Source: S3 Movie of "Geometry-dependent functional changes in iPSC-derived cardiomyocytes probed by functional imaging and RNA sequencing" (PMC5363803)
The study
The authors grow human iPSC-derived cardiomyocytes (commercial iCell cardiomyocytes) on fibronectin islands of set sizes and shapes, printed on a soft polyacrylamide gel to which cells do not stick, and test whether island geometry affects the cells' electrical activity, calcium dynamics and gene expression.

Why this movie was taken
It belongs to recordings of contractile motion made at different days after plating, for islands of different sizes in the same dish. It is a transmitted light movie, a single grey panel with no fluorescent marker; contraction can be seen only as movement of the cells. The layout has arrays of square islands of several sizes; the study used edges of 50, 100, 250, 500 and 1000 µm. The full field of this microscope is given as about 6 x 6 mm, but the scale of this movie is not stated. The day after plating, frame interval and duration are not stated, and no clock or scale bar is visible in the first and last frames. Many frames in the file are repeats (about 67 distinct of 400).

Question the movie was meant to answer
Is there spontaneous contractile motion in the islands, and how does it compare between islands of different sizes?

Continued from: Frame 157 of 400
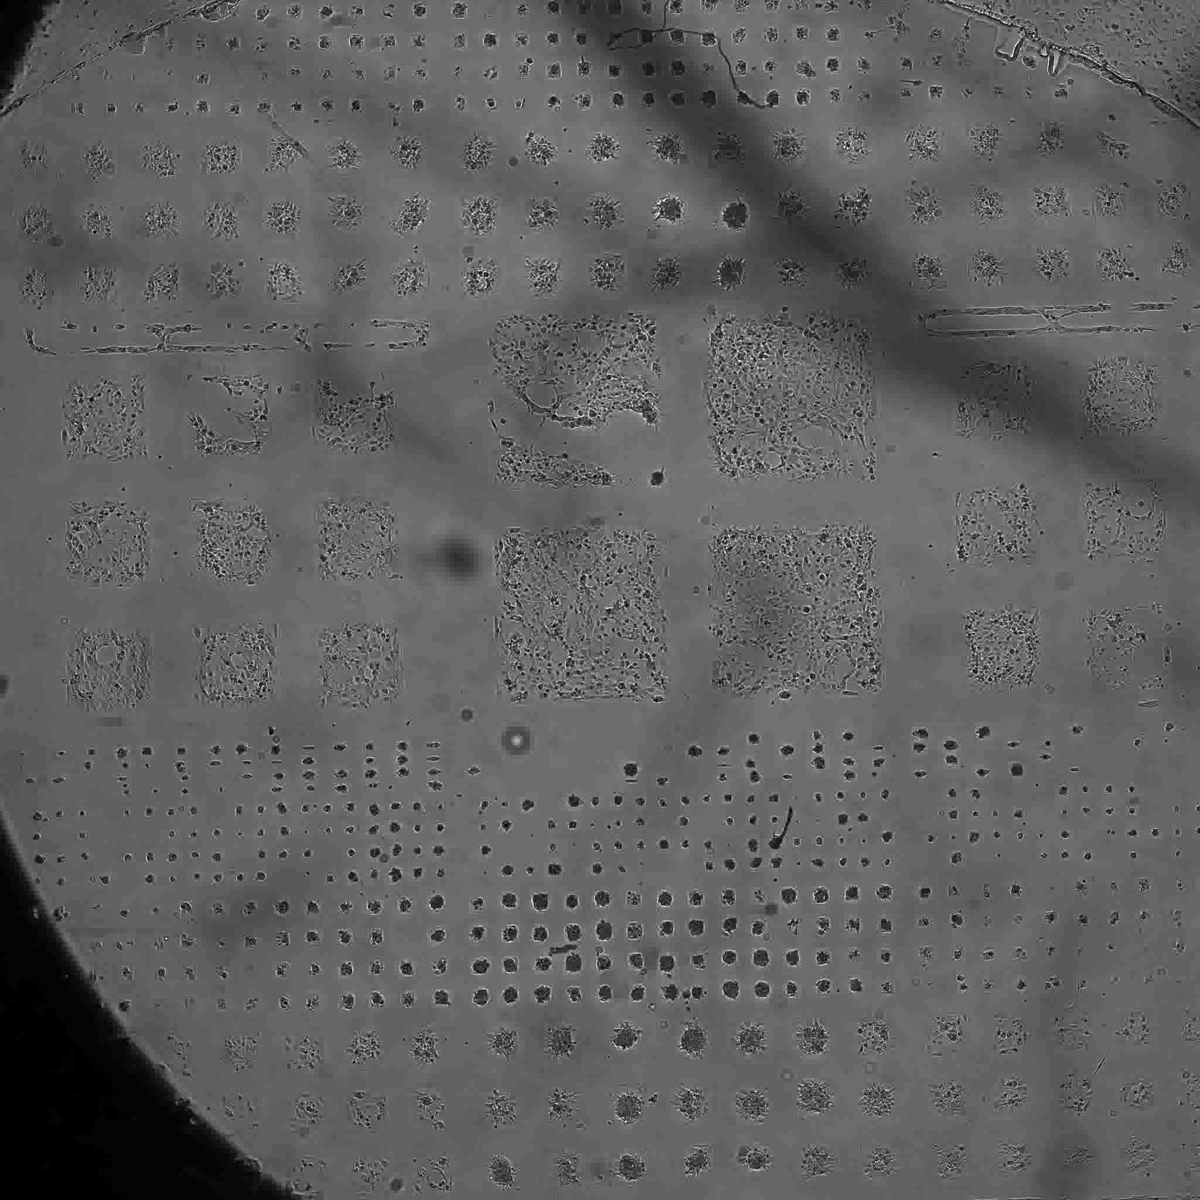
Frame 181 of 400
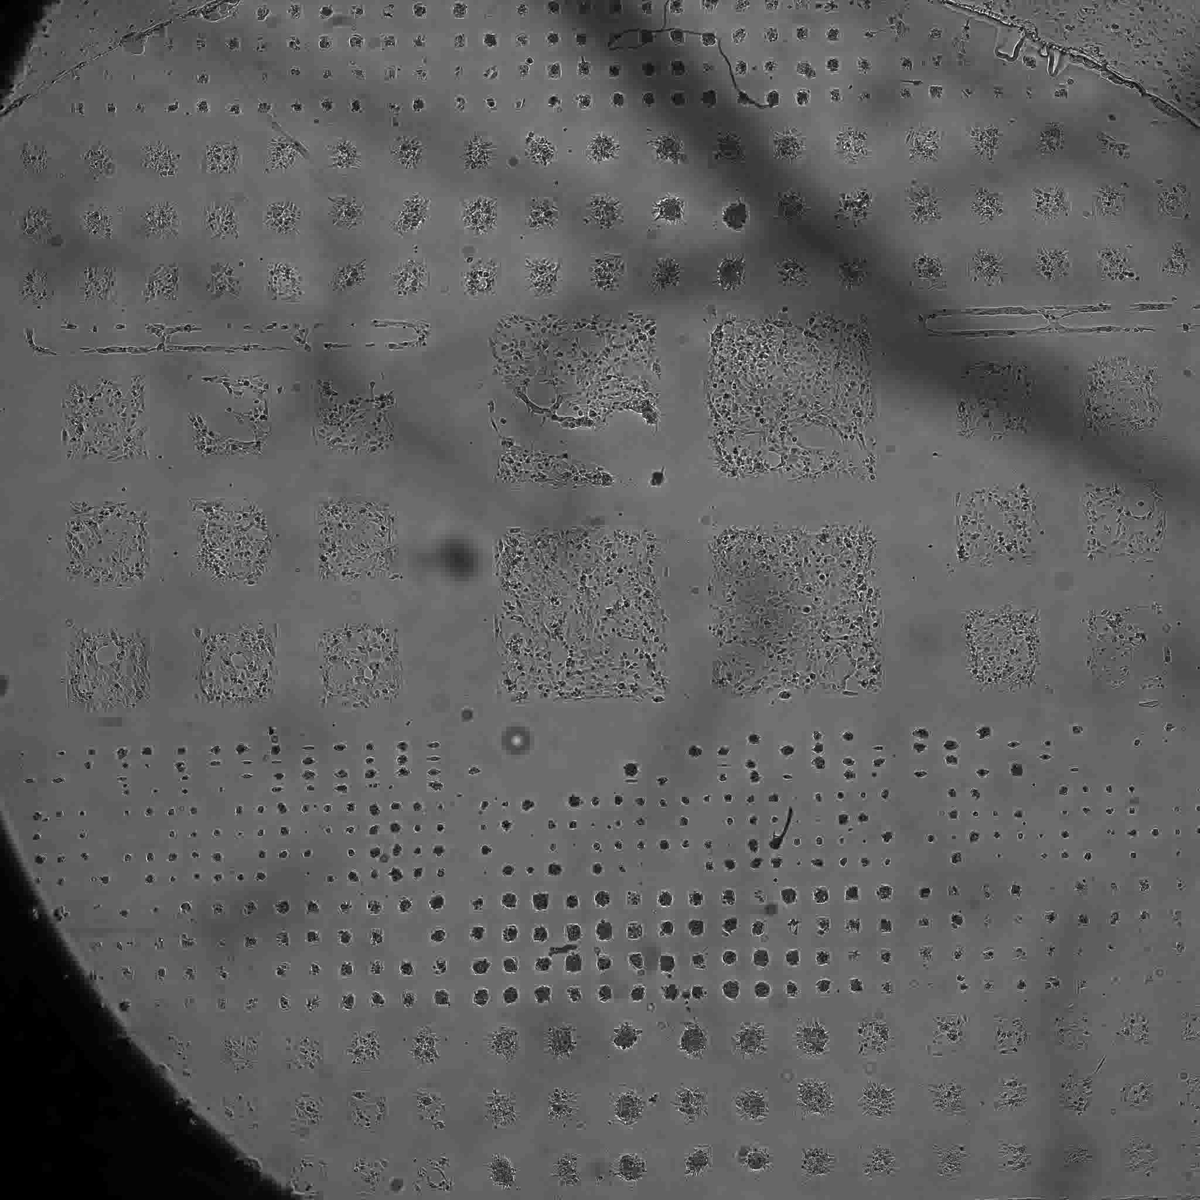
The torn sheet relaxes early in this interval, with its cord returning toward the gap, and another 1000 µm sheet contracts near frame 174 and is still shortened in frame 181. That second sheet last contracted near frame 71, so its cycle takes roughly 100 frames. Many 250 µm heaps repeat in about 40 frames, and 33 of the 78 measured begin a beat here.

The narrow tracks of cells beside the large sheets behave differently. One shows a faint movement near frame 173, far smaller than that of the sheets. In other work, cardiomyocytes confined to thin strips align their myofibrils along the strip, so shortening there would slide cells lengthwise, and a track held at many points along its length may show little net movement. Few cells, or cells that are not all cardiomyocytes, would give the same result, and alignment cannot be seen here.

Movement shows that cells shorten, but not how their voltage or calcium changes.

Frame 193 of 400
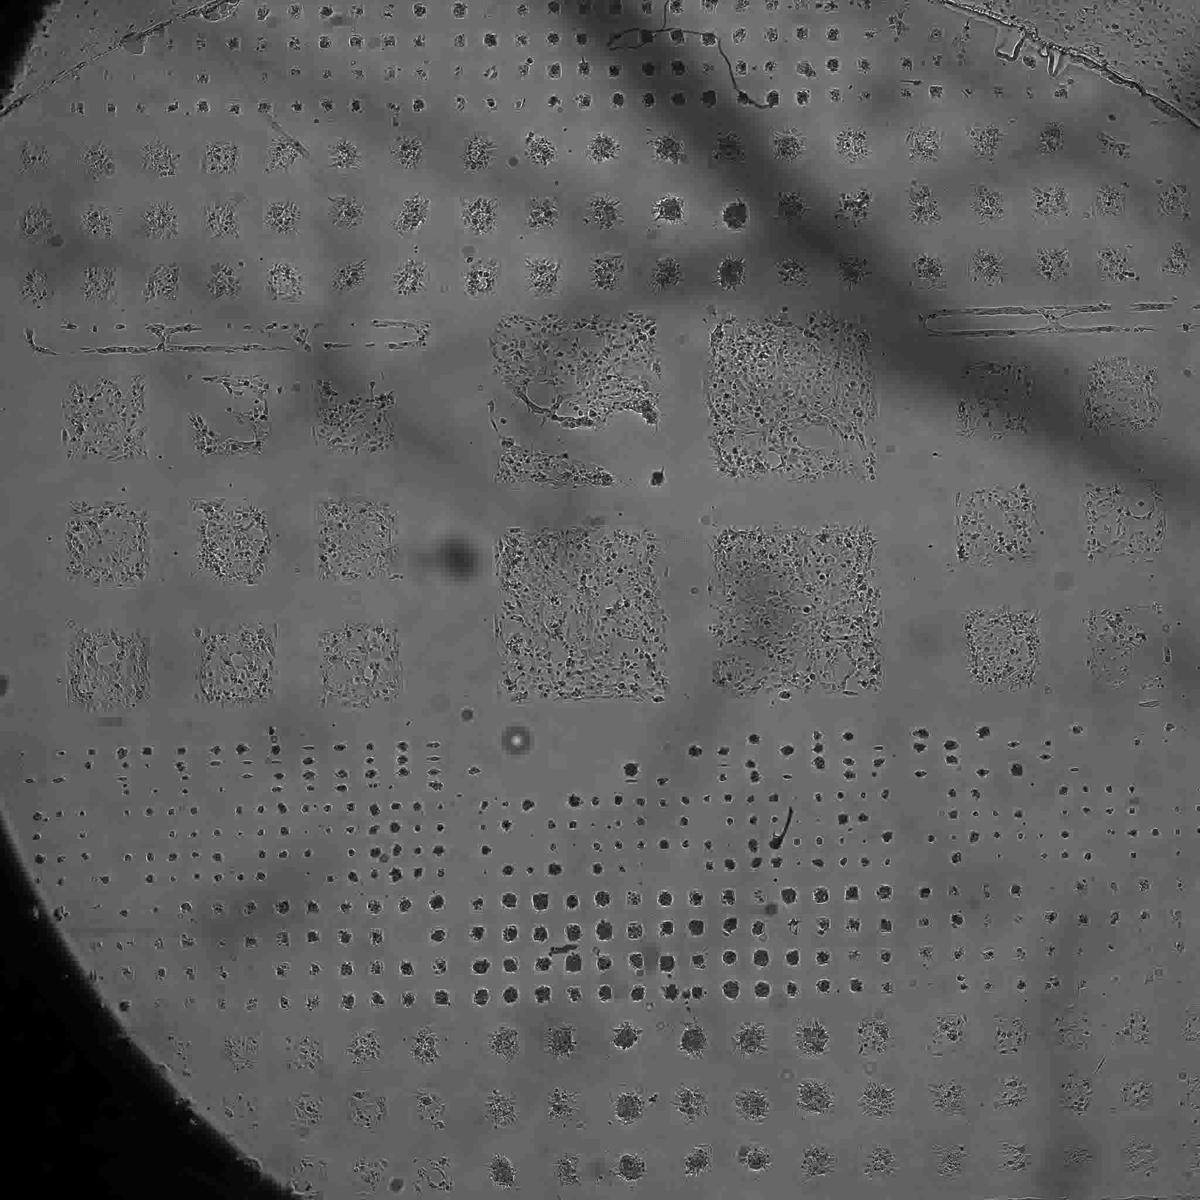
The torn sheet is between beats, which is why the rounded hole beside its cord keeps its size and curvature here. Its arched rim probably carries steady actomyosin tension along the cord, resisted at its attachments, and this resting load is separate from the calcium-triggered beat, in which the cord is pulled back further toward the sheet.

Other tissues are active. One 1000 µm sheet relaxes around frames 185 to 190, its neighbour starts to contract just as the first releases, and a 500 µm sheet contracts near frame 184. About 14 of the 78 measured 250 µm heaps begin a beat and others relax.

Two large sheets side by side can thus be in opposite phases. The bare gel between them interrupts gap junctions, so each follows its own pacemaker, and whatever strain one puts into the gel is not enough to make the other contract with it. Each sheet beats about once per 100 frames, slower than most heaps.

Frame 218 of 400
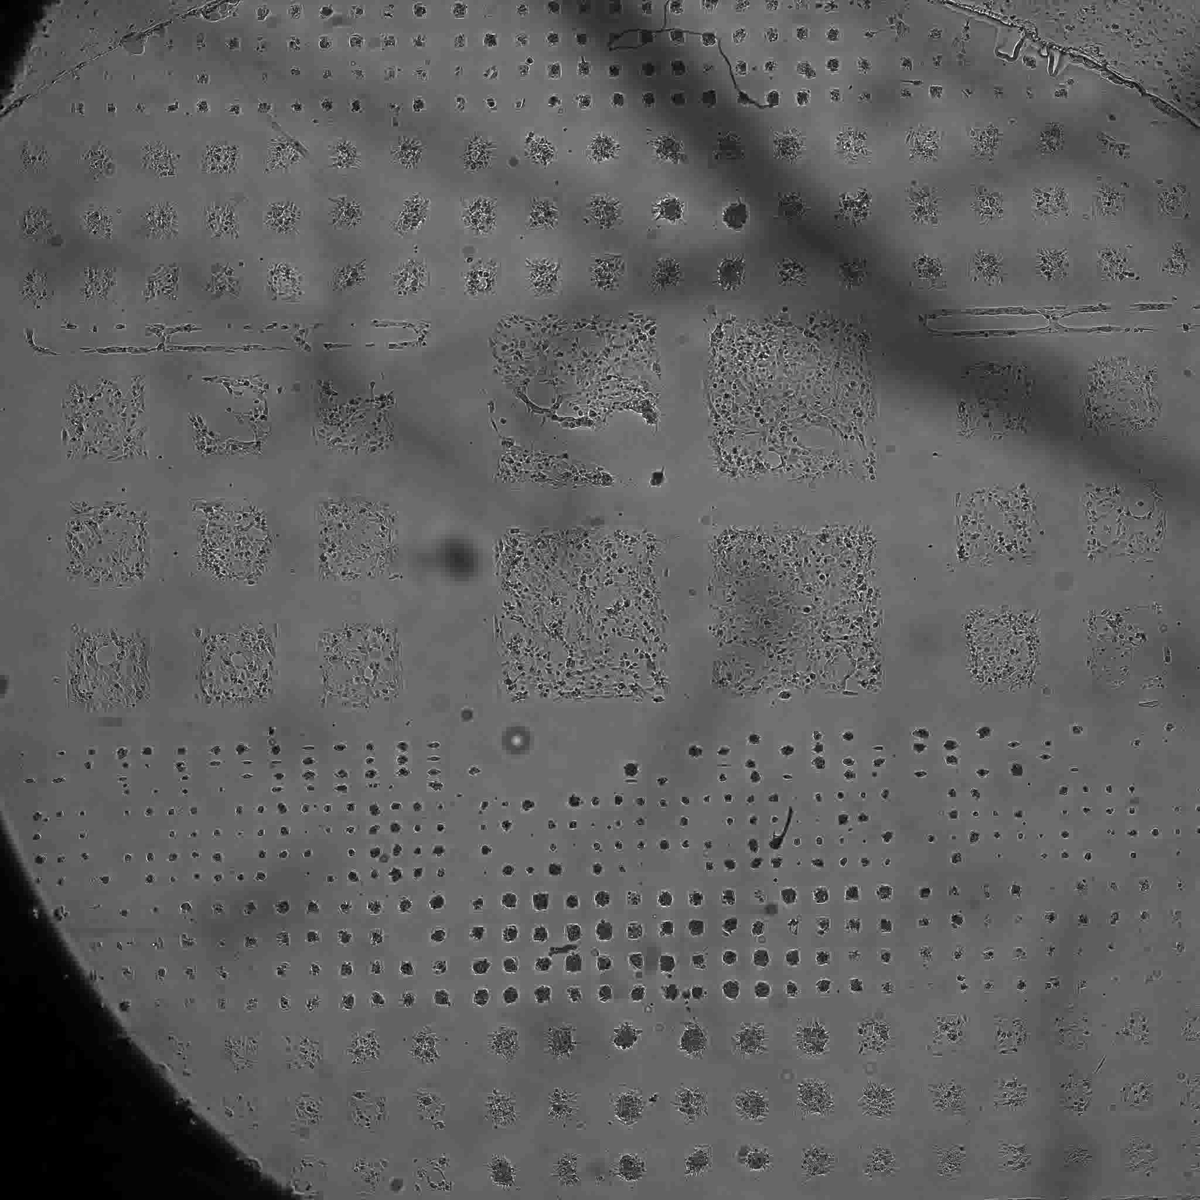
One 1000 µm sheet contracts near frame 213, about 124 frames after its previous beat, while its neighbour relaxes around frames 205 to 208. About 40 of the 78 measured 250 µm heaps begin a beat, so the smaller tissues again complete more cycles than the sheets.

Among the dense clumps of the arrays that are probably the 100 µm islands, some also twitch: their edges or internal texture shift and then shift back about 10 frames later, as in the larger islands. The movement is close to the limit of detection, and most clumps, including nearly all of the smallest, cannot be scored. Some clumps keep nearly square corners while neighbours have rounded up. Square clumps are probably still pinned to the fibronectin edge, whereas in rounded ones cohesion and cortical tension seem to outweigh adhesion. Rounded clumps, with less anchorage, might shorten more freely for the same force, so clump shape could confound the size comparison along with density.

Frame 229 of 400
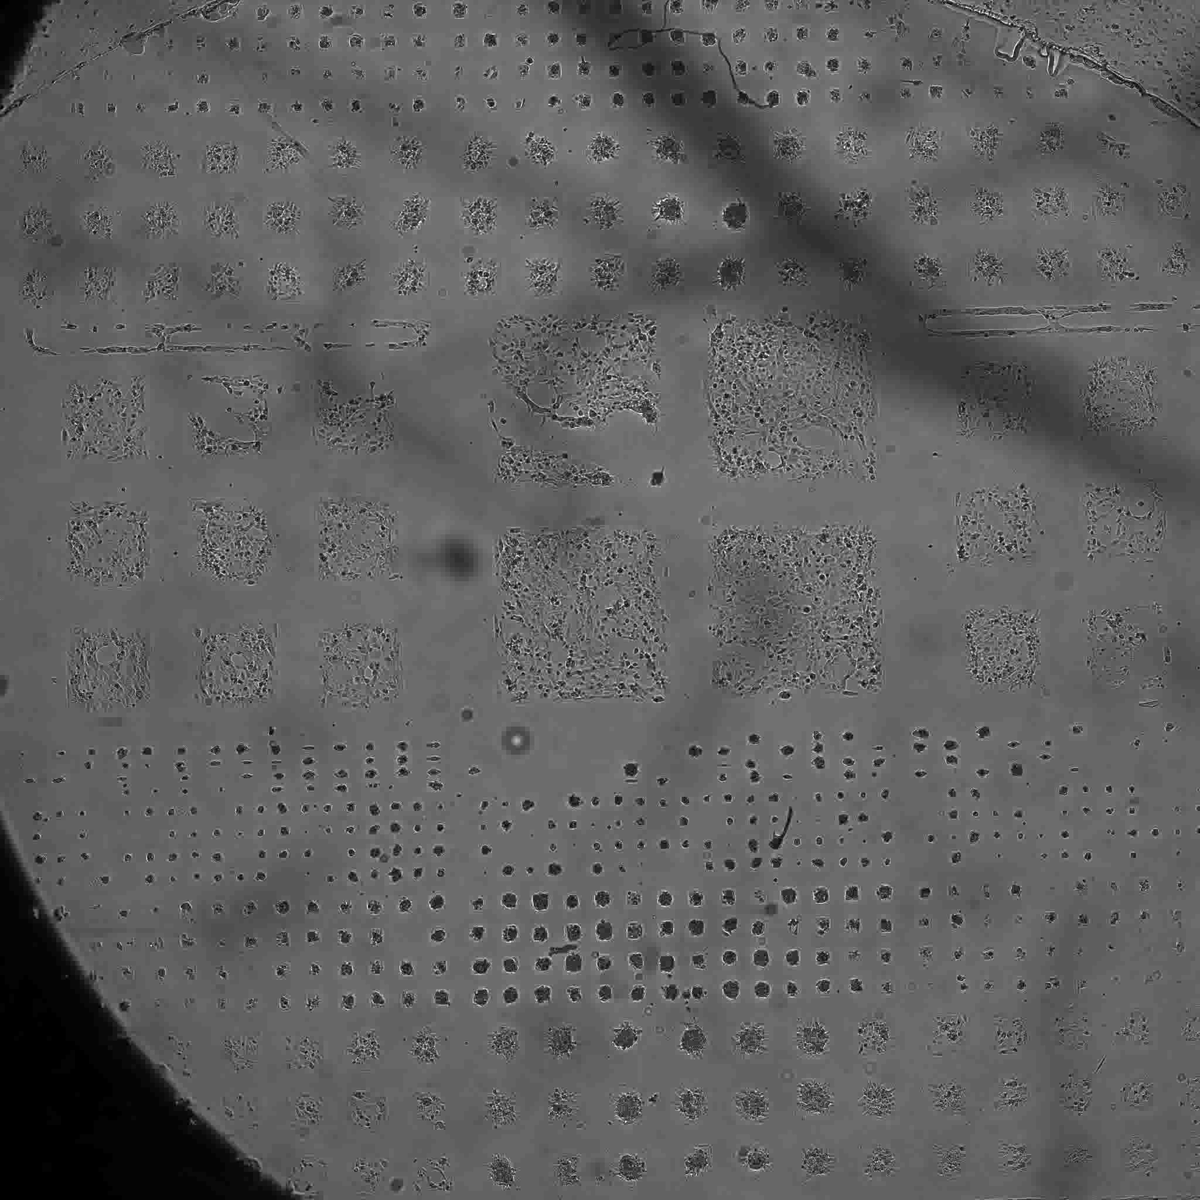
The torn sheet contracts near frame 227, and the dark rounded cells scattered through it serve as position markers. Those near the free edge move most: the cord and the lower rim of the hole are drawn toward the intact sheet, while cells deep in the sheet move less because their neighbours pull the other way. Almost every region starts within about two frames, including the strip across the gap, so no slow wave is seen. The impulse must cross the whole sheet in less time than these frames resolve.

Another 1000 µm sheet relaxes at nearly the same time. Two or three 500 µm sheets also begin a beat within this short interval, and about 16 of the 78 measured 250 µm heaps do so. The markers also carry a caution: rounded cells may be poorly spread, dying or lying on top, and can be carried along by the sheet without contracting themselves, so cell cover alone is a poor guide to how strongly an island beats.

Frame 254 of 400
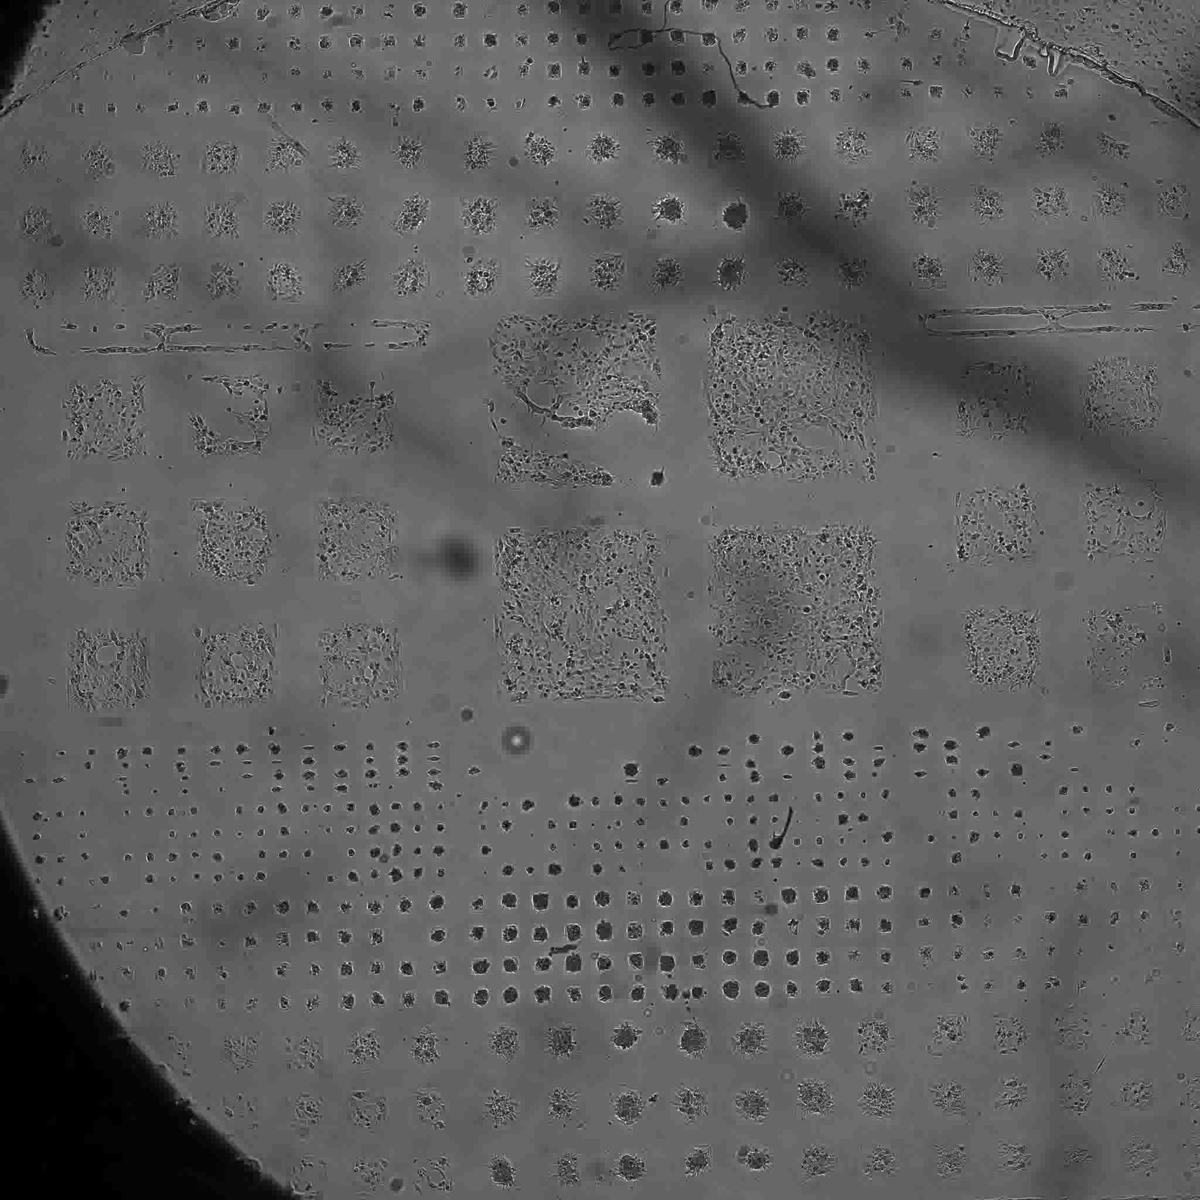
The islands keep beating out of step. The torn sheet relaxes near frame 240, several 500 µm sheets begin a beat, and about 39 of the 78 measured 250 µm heaps do so. One 500 µm sheet contracts near frame 240, only about 55 frames after its last beat, where its two previous intervals were about 80. An early beat like this could come from a second focus in the sheet firing ahead of the usual pacemaker, although motion alone cannot show where it began.

The elastic gel offers a possible link between neighbours. In other work, cardiac cells about 100 µm apart on an elastic gel synchronised without touching, over minutes (PMC5797104). The heaps here show no sign of it: neighbouring islands are no more in phase than distant ones. Either the strain dies away across the gap, or the recording is too short for such entrainment. Gap-junction isolation therefore seems enough to leave each island with its own rhythm.

